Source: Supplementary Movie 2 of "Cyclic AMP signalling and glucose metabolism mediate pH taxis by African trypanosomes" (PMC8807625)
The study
The authors grow procyclic (insect midgut) forms of Trypanosoma brucei on semi-solid agarose plates, where early procyclic communities form projections that extend from the inoculation site ("social motility"), and test what influences this group migration.

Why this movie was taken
It tests an external source of acid. Early procyclic forms (probably strain EATRO1125 on DTM medium, as in the matching figure; the movie legend gives no strain) were spotted on a plate and grown for several days until projections were about 2 cm long. Hydrochloric acid (by the methods, 30 µl of a 1 M stock) was then pipetted at the two sites marked by black arrows and "H+", 1.3-1.5 cm from the nearest projections. The whole plate is filmed (dish 85 mm across); no fluorescent marker is described. The red marks near the projections and at the spots are not explained. Such plates were incubated for 16-20 h after spotting; frame interval and total time are not stated and no clock is printed. The video is shown as a rewind loop, so part may play backwards.

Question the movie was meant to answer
Does acid placed on the plate affect the projections, and if so which ones, and how?

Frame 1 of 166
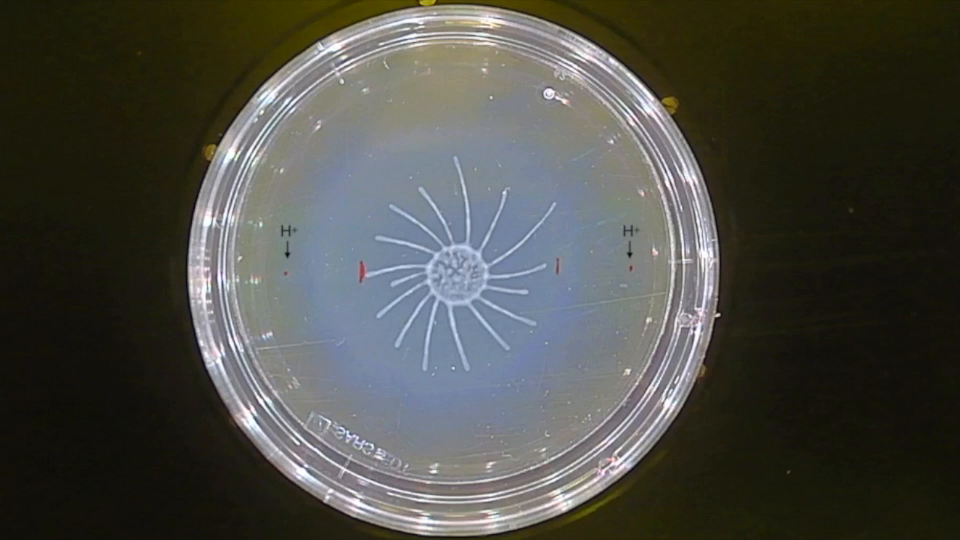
The system is a community of early procyclic *Trypanosoma brucei*, the form that lives in the tsetse midgut, growing on semi-solid agarose. Each cell swims with its own flagellum, but on this surface the parasites migrate as groups. The dense, mottled disc at the inoculation site has sent out about sixteen narrow arms, each a moving column of many cells too small to resolve here. The arms fan out all round, stay separate, and several curve in the same rotational sense, so migration is organised rather than random spreading.

In other work, procyclic cells excrete acidic end products such as acetate and succinate when they metabolise glucose, and social motility depends on cyclic AMP signalling in the flagellum. A growing community could therefore acidify its surroundings, and its cells might use pH to steer outward. The two acid sites test this with an external source on opposite flanks, leaving the remaining arms as internal controls.

The arms are already established, the longest tips lying nearly 2 cm from the community's centre. The tips facing the acid sites are still about 1.3-1.4 cm away from them, and neither shows a clear turn or retreat. I read this as the starting state, before any visible response; the unprinted clock and rewind loop leave its exact timing open.

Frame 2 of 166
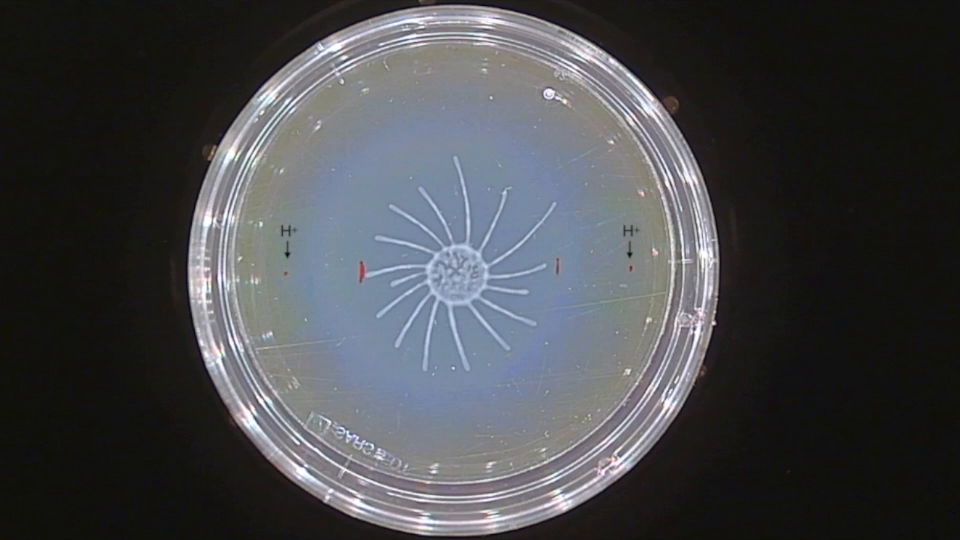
The trypanosome community does not visibly change over this step. Every arm keeps its length, curvature and spacing, and the tips facing the two acid sites hold the same positions as the arms pointing elsewhere. The tint of the agar shifts, but so does the background outside the dish, so this is camera adjustment and not evidence of a pH change around the cells.

A lack of immediate response is what I would expect whether or not the parasites sense acid. The drops probably spread over the wet surface, as base drops do in a companion movie of this study, where they cover discs about 8 mm in radius. The acid's edge may therefore start only about half a centimetre from the nearest tips, but protons must still cross that gap, and the medium's buffers probably bind many of them on the way. Column advance is also the summed progress of many cells, too slow to show between neighbouring frames. This step therefore serves as a baseline, and does not yet show whether the facing arms are sensitive or indifferent to acid.

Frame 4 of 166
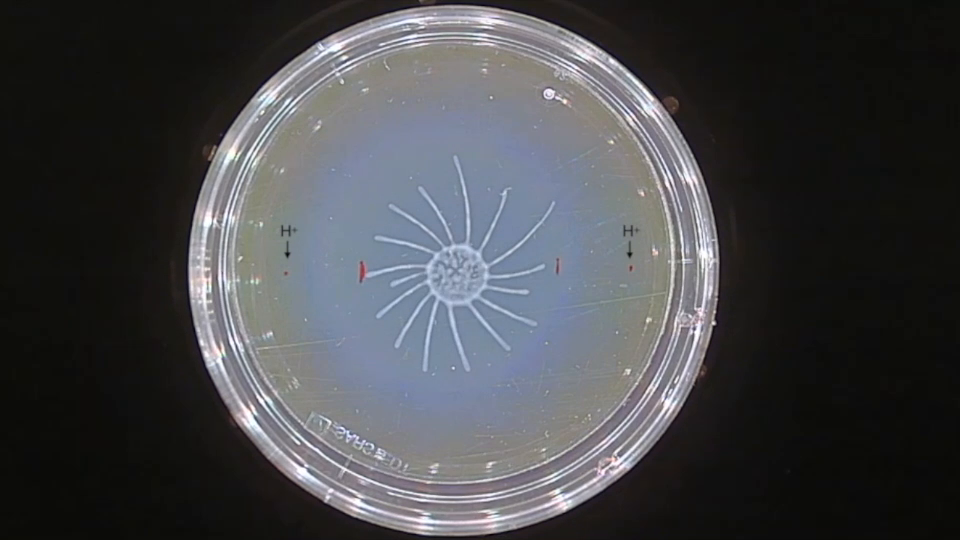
The first response to acid is probably starting on one flank. There the acid-facing arm ends about 0.3 mm closer to the community than two frames ago, and the tip of its long curved neighbour has shifted about 0.25 mm sideways, away from the acid, without getting shorter. Both changes are small, but they are larger than the slight drift of the plate, and arms pointing elsewhere hold or gain about 0.1 mm. The opposite acid-facing tip has not measurably moved.

If this grows over later frames while arms pointing elsewhere advance, it would suggest that cells at the tip are reversing or no longer pushing outward. Reversed playback of ordinary outward growth would also shorten an arm, but would shorten the distant ones too, so direction in time matters. The columns themselves are stable, which probably means that any acid reaching them is still weak, or has acted too briefly, to redirect more than the cells at the very front.

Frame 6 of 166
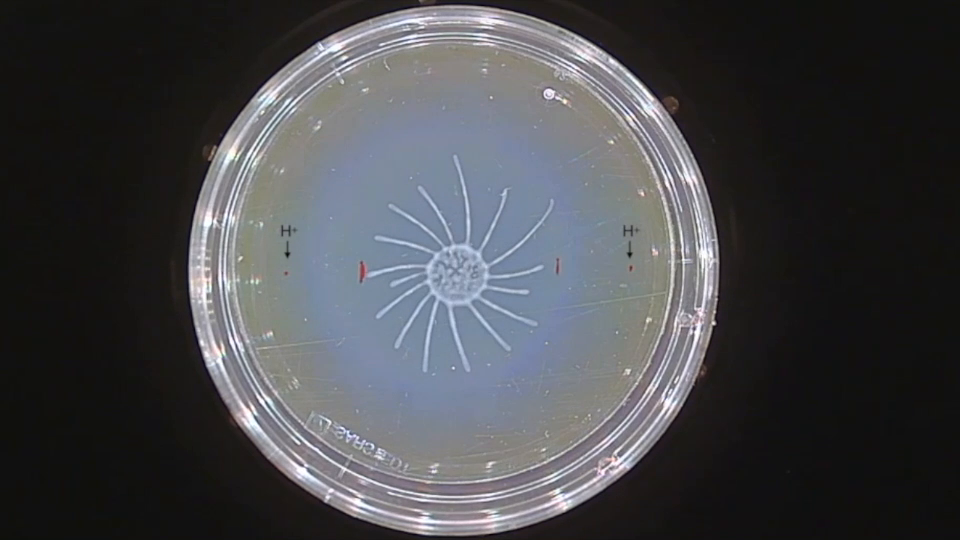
The local response is growing on one acid-facing flank. The long curved arm beside the facing one now ends slightly steeper, its tip another 0.4 mm or so further from the acid and still pointing outward, and the facing arm itself has drawn back about 0.25 mm more. Arms pointing elsewhere hold their places or gain about 0.1 mm, so a whole-plate shift is unlikely. The opposite facing tip has moved by no more than about 0.1 mm.

The long arm's change is a bend rather than a shortening, and simple reversed playback of growth along the same track would not readily give a sideways shift. If it continues, the cells near the tip are probably biasing their swimming away from acid while the column stays intact, rather than stopping or dying. The facing tip's steady withdrawal over successive frames makes chance less likely, but the restriction to one flank could still reflect uneven acid spread.

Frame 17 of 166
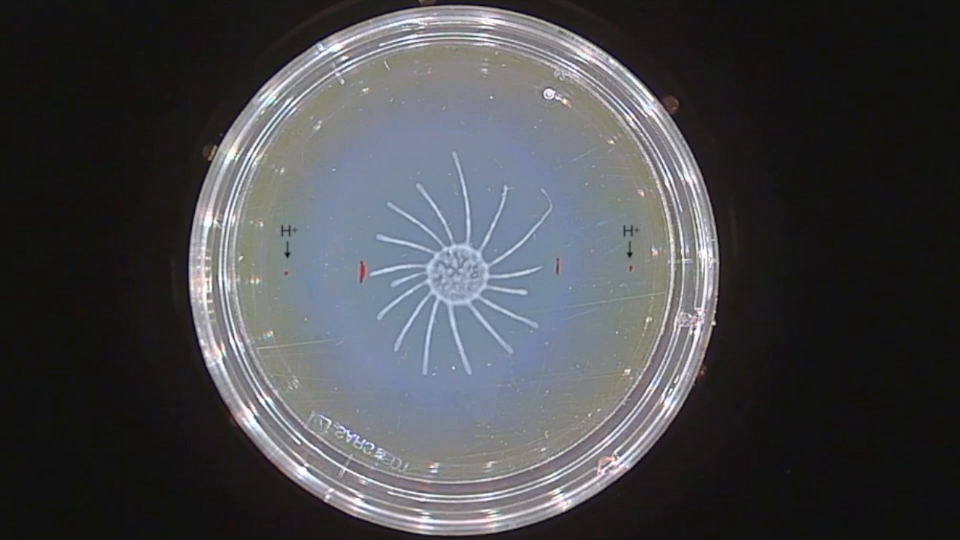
The parasites in the long curved arm are now turning away from the acid, which firms up the earlier bend. Its end has become a thin hook, and the tip has swung about 2 mm back across the arm's former heading. The turn builds steadily over the interval. The sparse hook probably contains relatively few cells leading the new path, while the older column stays in place behind them.

The directly facing arms respond differently: both draw back without a clear turn. On the long arm's flank the facing arm loses a further 0.2 mm and its end tapers, and on the opposite flank the tip, steady until now, withdraws about 0.5 mm and opens a gap from its mark. An arm next to each facing one still edged outward at first, then begins to lose 0.2-0.3 mm. Withdrawal therefore reaches the four fronts one after another. Meanwhile several arms pointing elsewhere lengthen by roughly 0.5 mm, so the community is still migrating and this stretch probably plays forward.

This pattern fits cells biasing their swimming away from acid rather than general toxicity, although local inhibition could explain the facing tips. A spreading proton gradient is the likely cue, but pH is not measured here.

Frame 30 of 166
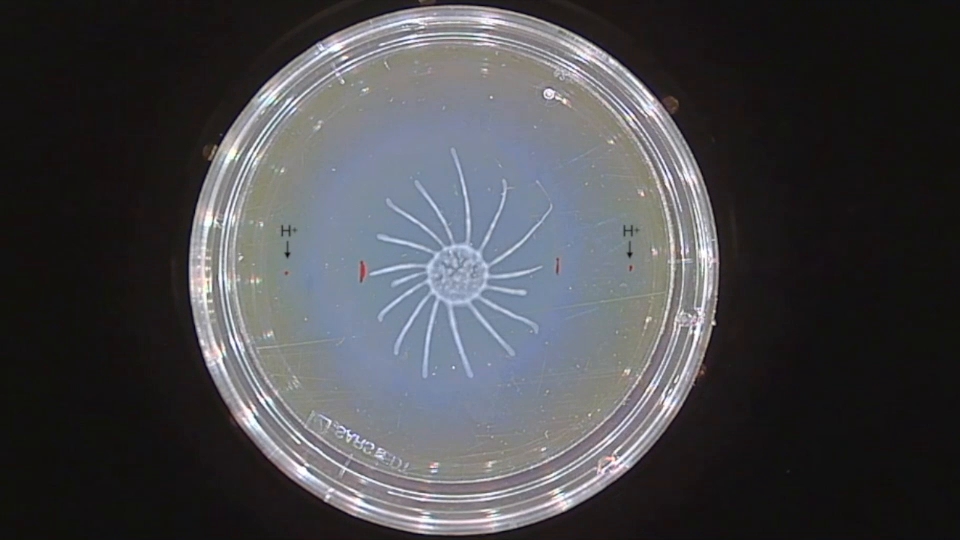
The trypanosome community is now sorting by position relative to the acid: facing arms stall, flanking arms turn away, and distant arms keep advancing. In the long curved arm, the hook has extended roughly 1.5 mm along its new heading, while the bend and the column behind it stay in place. Cells at the front are therefore still motile and still moving outward, on a redirected path; the hook remains thin, so probably few have taken it.

Turning is also appearing elsewhere. On the same acid flank, an arm on the other side of the facing one has curled its tip nearly 1 mm away from the acid, and the next arm beyond the long one gains about 1 mm and begins to veer the same way as its neighbour. Beside the opposite site, an arm on each side of the facing one shows a smaller curl. Both facing tips hold their positions, and the arms immediately next to them make no progress either, so this response looks like arrest rather than continuing retreat. The arms pointing elsewhere lengthen by about 0.5-0.6 mm.

Turning on both flanks, away from each site, strengthens acid avoidance over chance or general toxicity. Halting and diverting are also the two ways in which projections elsewhere avoid a neighbouring community (PMC2813273). Arrest of the facing arms could still reflect local inhibition.

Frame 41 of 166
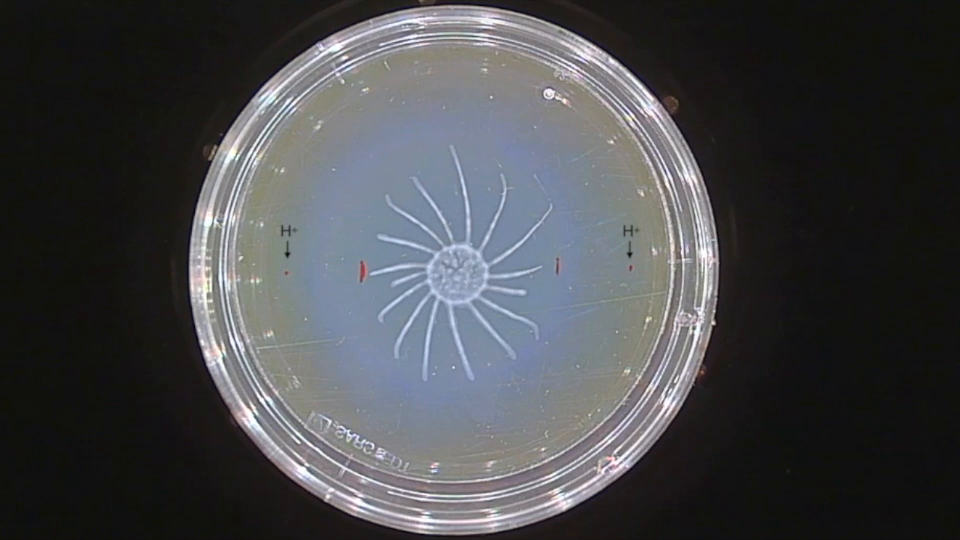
The trypanosome community keeps up the same sorting, with the turned columns now advancing along their new headings. The curled tip on the other side of the facing arm has lengthened by about 1 mm, still pointing away from the acid. The long arm's hook and the arm beyond it also extend by roughly 1 mm, and that next arm now clearly bends away from the acid as well. The hook stays thin and faint, so few cells probably follow this path and the older column is not emptying into it. Beside the opposite acid site, the curl on one side of the facing arm lengthens by about 0.5 mm, while the one on the other side gains only about 0.2 mm.

Both facing tips remain where they were, and the short arm next to one also makes no measurable progress, while distant arms gain about 0.5 mm. The cells therefore have not lost motility across the plate. One possible reading is that flanking columns meet the gradient obliquely and can turn to its less acidic side, whereas facing columns meet it head-on with no favoured side. Local inhibition of the facing cells remains possible, since individual swimming and pH are not visible.

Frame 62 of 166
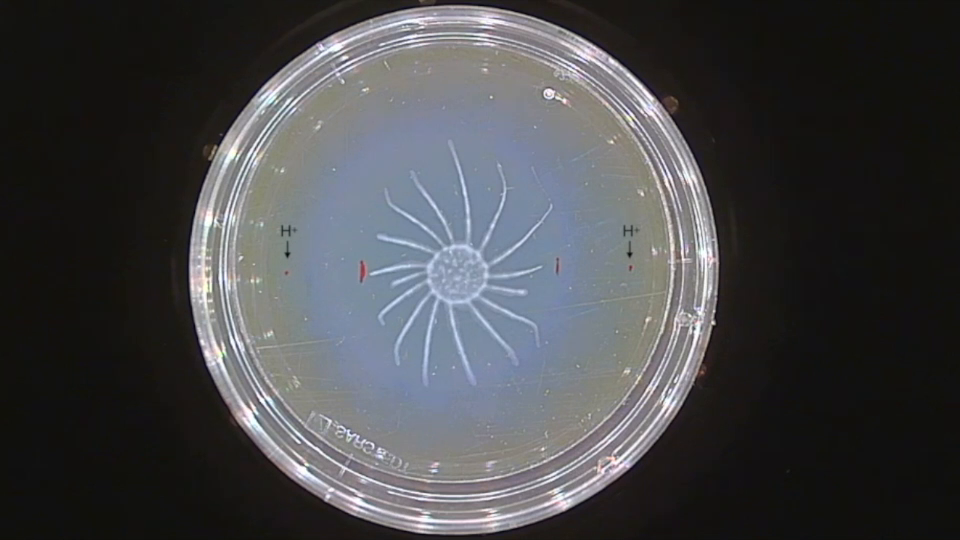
The trypanosome community now diverges around both acid sites, with turned columns advancing along their escape headings while the facing ones stay arrested. The curled arm beside the facing one and the long arm's sparse hook each gain about 1.1-1.2 mm, and the arm beyond the hook gains about 1.7 mm, the most of any. On the opposite flank, tips on either side of the facing arm bend further apart. Arms pointing elsewhere gain about 0.8-1 mm, so the turned fronts on the first flank at least keep pace and their cells show no general loss of motility.

The handedness is informative: neighbours on opposite sides of each site bend in opposite senses, both away from acid. The community's inherent shared curvature would not predict this, so the cells are probably following a local repellent gradient. Both facing tips hold their positions without retreating, which still fits either a head-on barrier or local inhibition.

The dark branching gaps in the central disc close one after another, while its bright patches and rim stay distinct. Cells are therefore probably multiplying or moving into the gaps, and a loss of image contrast would not explain it.

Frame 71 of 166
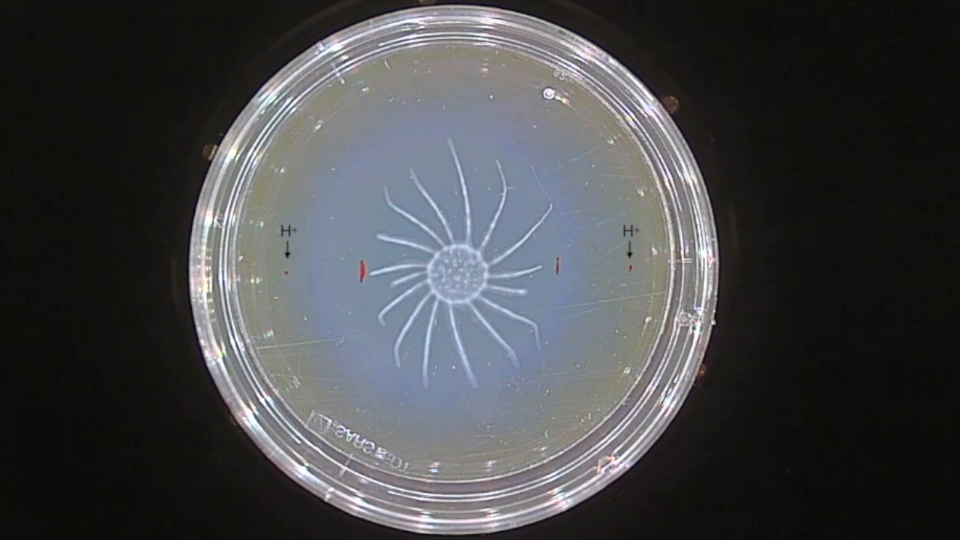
The trypanosome community keeps the same sorting and no new behaviour appears. Arms pointing away from both acid sites each gain roughly 0.2-0.3 mm, a little slower per frame than before, so cells there are still pushing outward. The turned columns also advance: the hook and the curled arm across from it gain about 0.3-0.4 mm and the arm beyond the hook nearly 0.6 mm. On the opposite flank the two curls gain 0.2 mm or less. No turned tip swings back toward its original heading. The gaps in the central disc have closed and show little further change.

Both facing tips stay where they were, and their columns remain intact, neither retreating nor visibly thinned. That persistence suggests the inhibitory condition at those fronts has not faded; if buffering or diffusion had flattened the proton gradient below what the cells can sense, outward growth should probably resume or the bends relax. It still does not separate avoidance from local inhibition in the facing arms, because a column of swimming cells held at a barrier and one of immobilised cells would look alike at this scale.

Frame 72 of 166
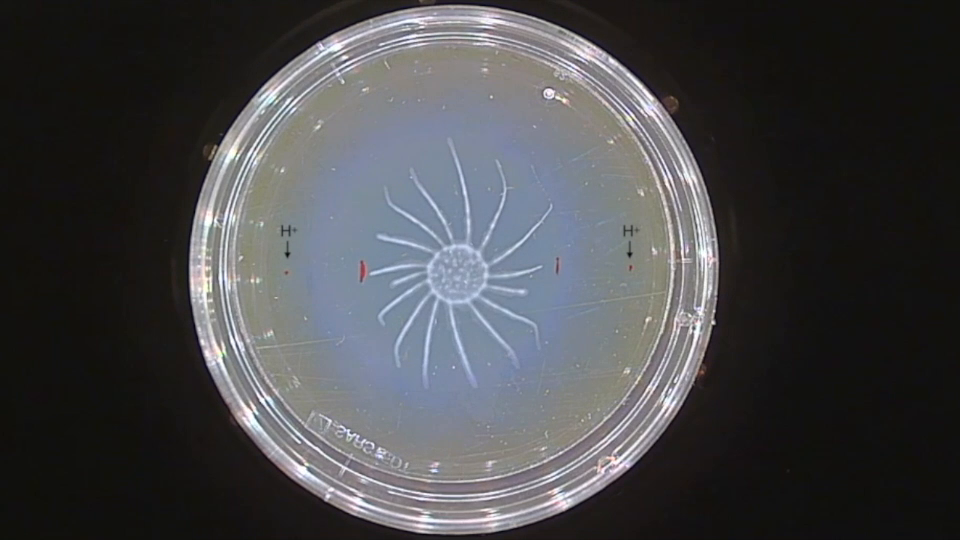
The trypanosome community does not visibly change over this single step. The distant arms, the oppositely bent columns beside each acid site and the stalled facing tips all keep their positions. At the recent pace, a freely growing front would gain only about 0.03-0.06 mm per frame, less than this view can resolve, so the stillness of the distant arms does not mean that their cells have stopped migrating.

The step does show that no column collapses, detaches or reverses abruptly, in keeping with a response built from the slow, summed bias of many swimming cells. It adds nothing to the choice between avoidance and local inhibition in the facing arms.

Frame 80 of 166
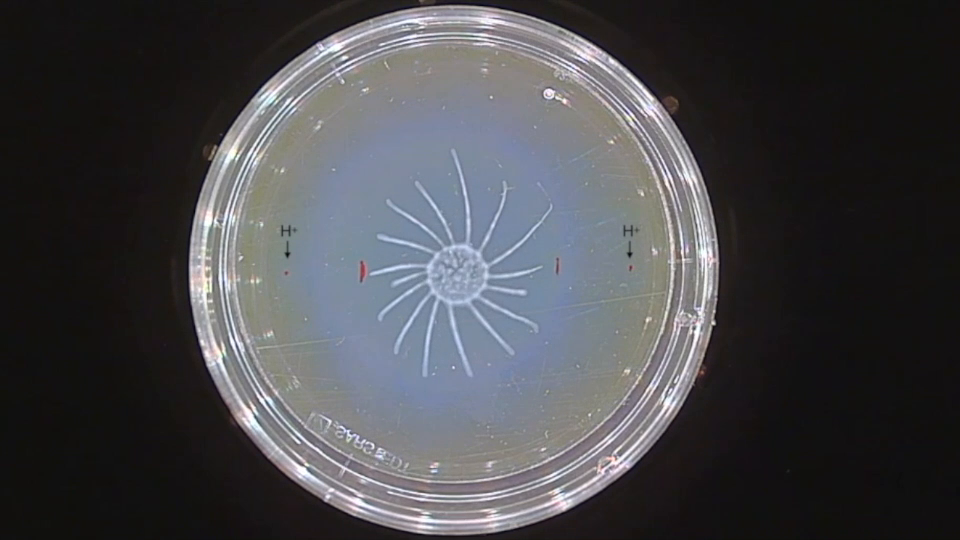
The trypanosome community appears to lose growth here, but this is almost certainly the rewind and not a biological retreat. Arms pointing elsewhere shorten by about 1.5-2 mm along the tracks they had made, several times faster per frame than they advanced, while the central disc regains its earlier coarse mottling. A real acid effect would not be expected to shorten the most distant columns in step with the curled ones and undo the disc's filling-in as well.

Read in true time order, the interval repeats outward migration. The sparse hook of the long arm and the curls beside both acid sites shorten from their ends, leaving the older columns in place, so the turns were made by cells at the front choosing a new heading, not by whole columns swinging sideways. The two facing tips barely move even in this fast replay, which supports arrest during this part of the response. Avoidance and local inhibition there remain unresolved.

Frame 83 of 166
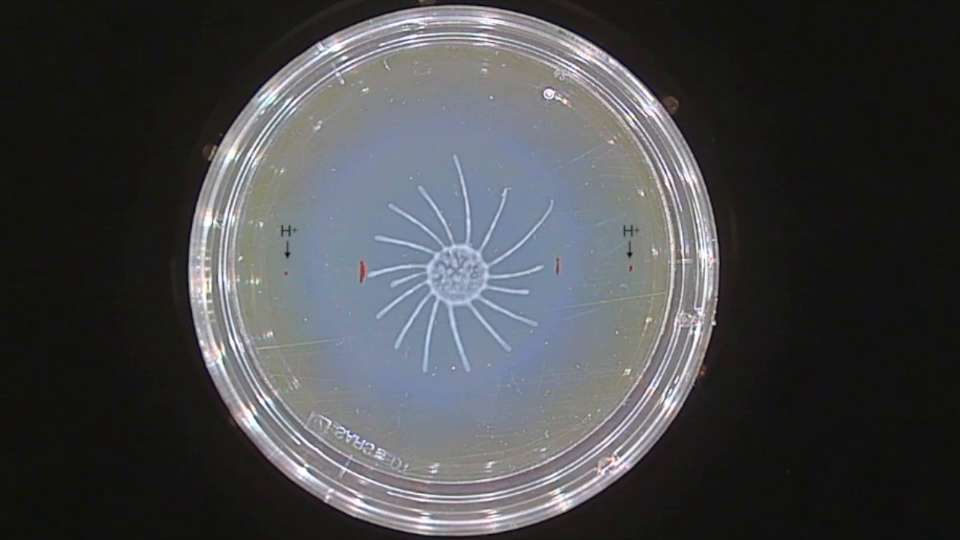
The rewind has reached the onset of the trypanosomes' acid response, where avoidance separates clearly from ordinary growth. Distant arms shorten by another 0.7-1 mm, which is their outward growth run backwards. Both acid-facing tips, and an arm next to each of them, instead lengthen by about 0.2-0.4 mm. In true time these fronts therefore drew back slightly while the rest of the community advanced, so the facing arms made a small early retreat before the arrest seen later. The cells may have reversed, or those at the edge may have died or dispersed.

The flanking fronts also uncurl: the long arm loses its hook, and its column ends almost straight at the former bend. Arms on both sides of the opposite site again point more directly outward. In true order, each front held its heading and then turned, so the bends arose during the response and were not part of the original pattern. A spreading proton gradient that reached a threshold would fit, though pH remains unmeasured.

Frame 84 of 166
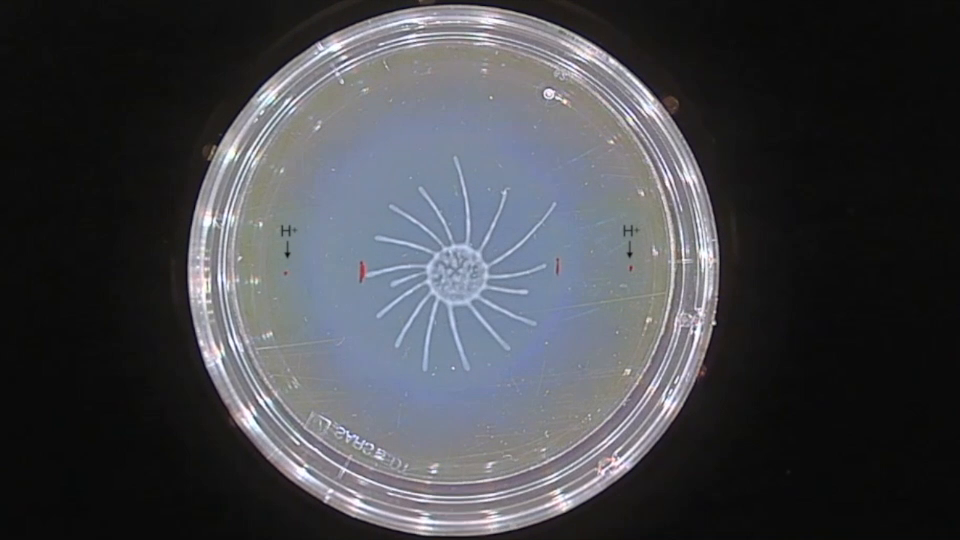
The rewind now returns the trypanosome community to about its starting state, so this step, read in true order, shows the earliest response to acid. The long curved arm ends straight and blunt here; later its tip lies about 0.6 mm away, bent from the acid. The original tip is no longer occupied by then, so the cells there probably moved off it or joined the new heading. The turn begins by displacing the arm's very end, before the hook extends from it.

The facing tip beside the long arm reaches about 0.5 mm closer to the acid here, and the opposite one about 0.2 mm, so both drew back early, the first more than the second, while distant arms advanced by at most about 0.2 mm. That supports the small retreat suspected at frame 4. The short arm next to the first facing one behaves oppositely: in true time it still advanced by about 0.1 mm. The front nearest the acid and the long arm's tip therefore respond first, and neighbouring fronts later, probably as a still shallow gradient spreads. Active reversal would fit, but loss of edge cells remains possible.

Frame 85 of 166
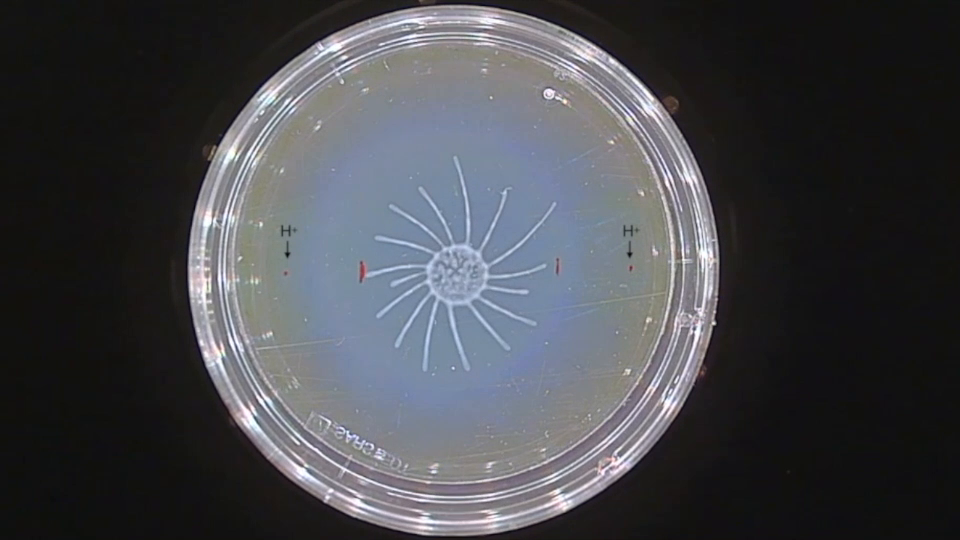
The trypanosome community does not visibly change over this step. All the arms keep their length and curvature, including the long arm that later hooks away, which still ends straight, and both facing tips, which still reach their furthest toward the acid. The slight change in tint extends to the background beyond the dish, so it does not report a pH change around the cells.

The same stillness and tint shift came between frames 1 and 2, so the sequence has probably restarted and is playing forward again. If so, the frame 84 step was the last step of the rewind, running back to the start at about its usual pace, and its comparison of the two states stands. Any retreat or turning that follows would then be the same response of the same cells seen again. It could sharpen the order of events, but would not be an independent test of avoidance against local inhibition.

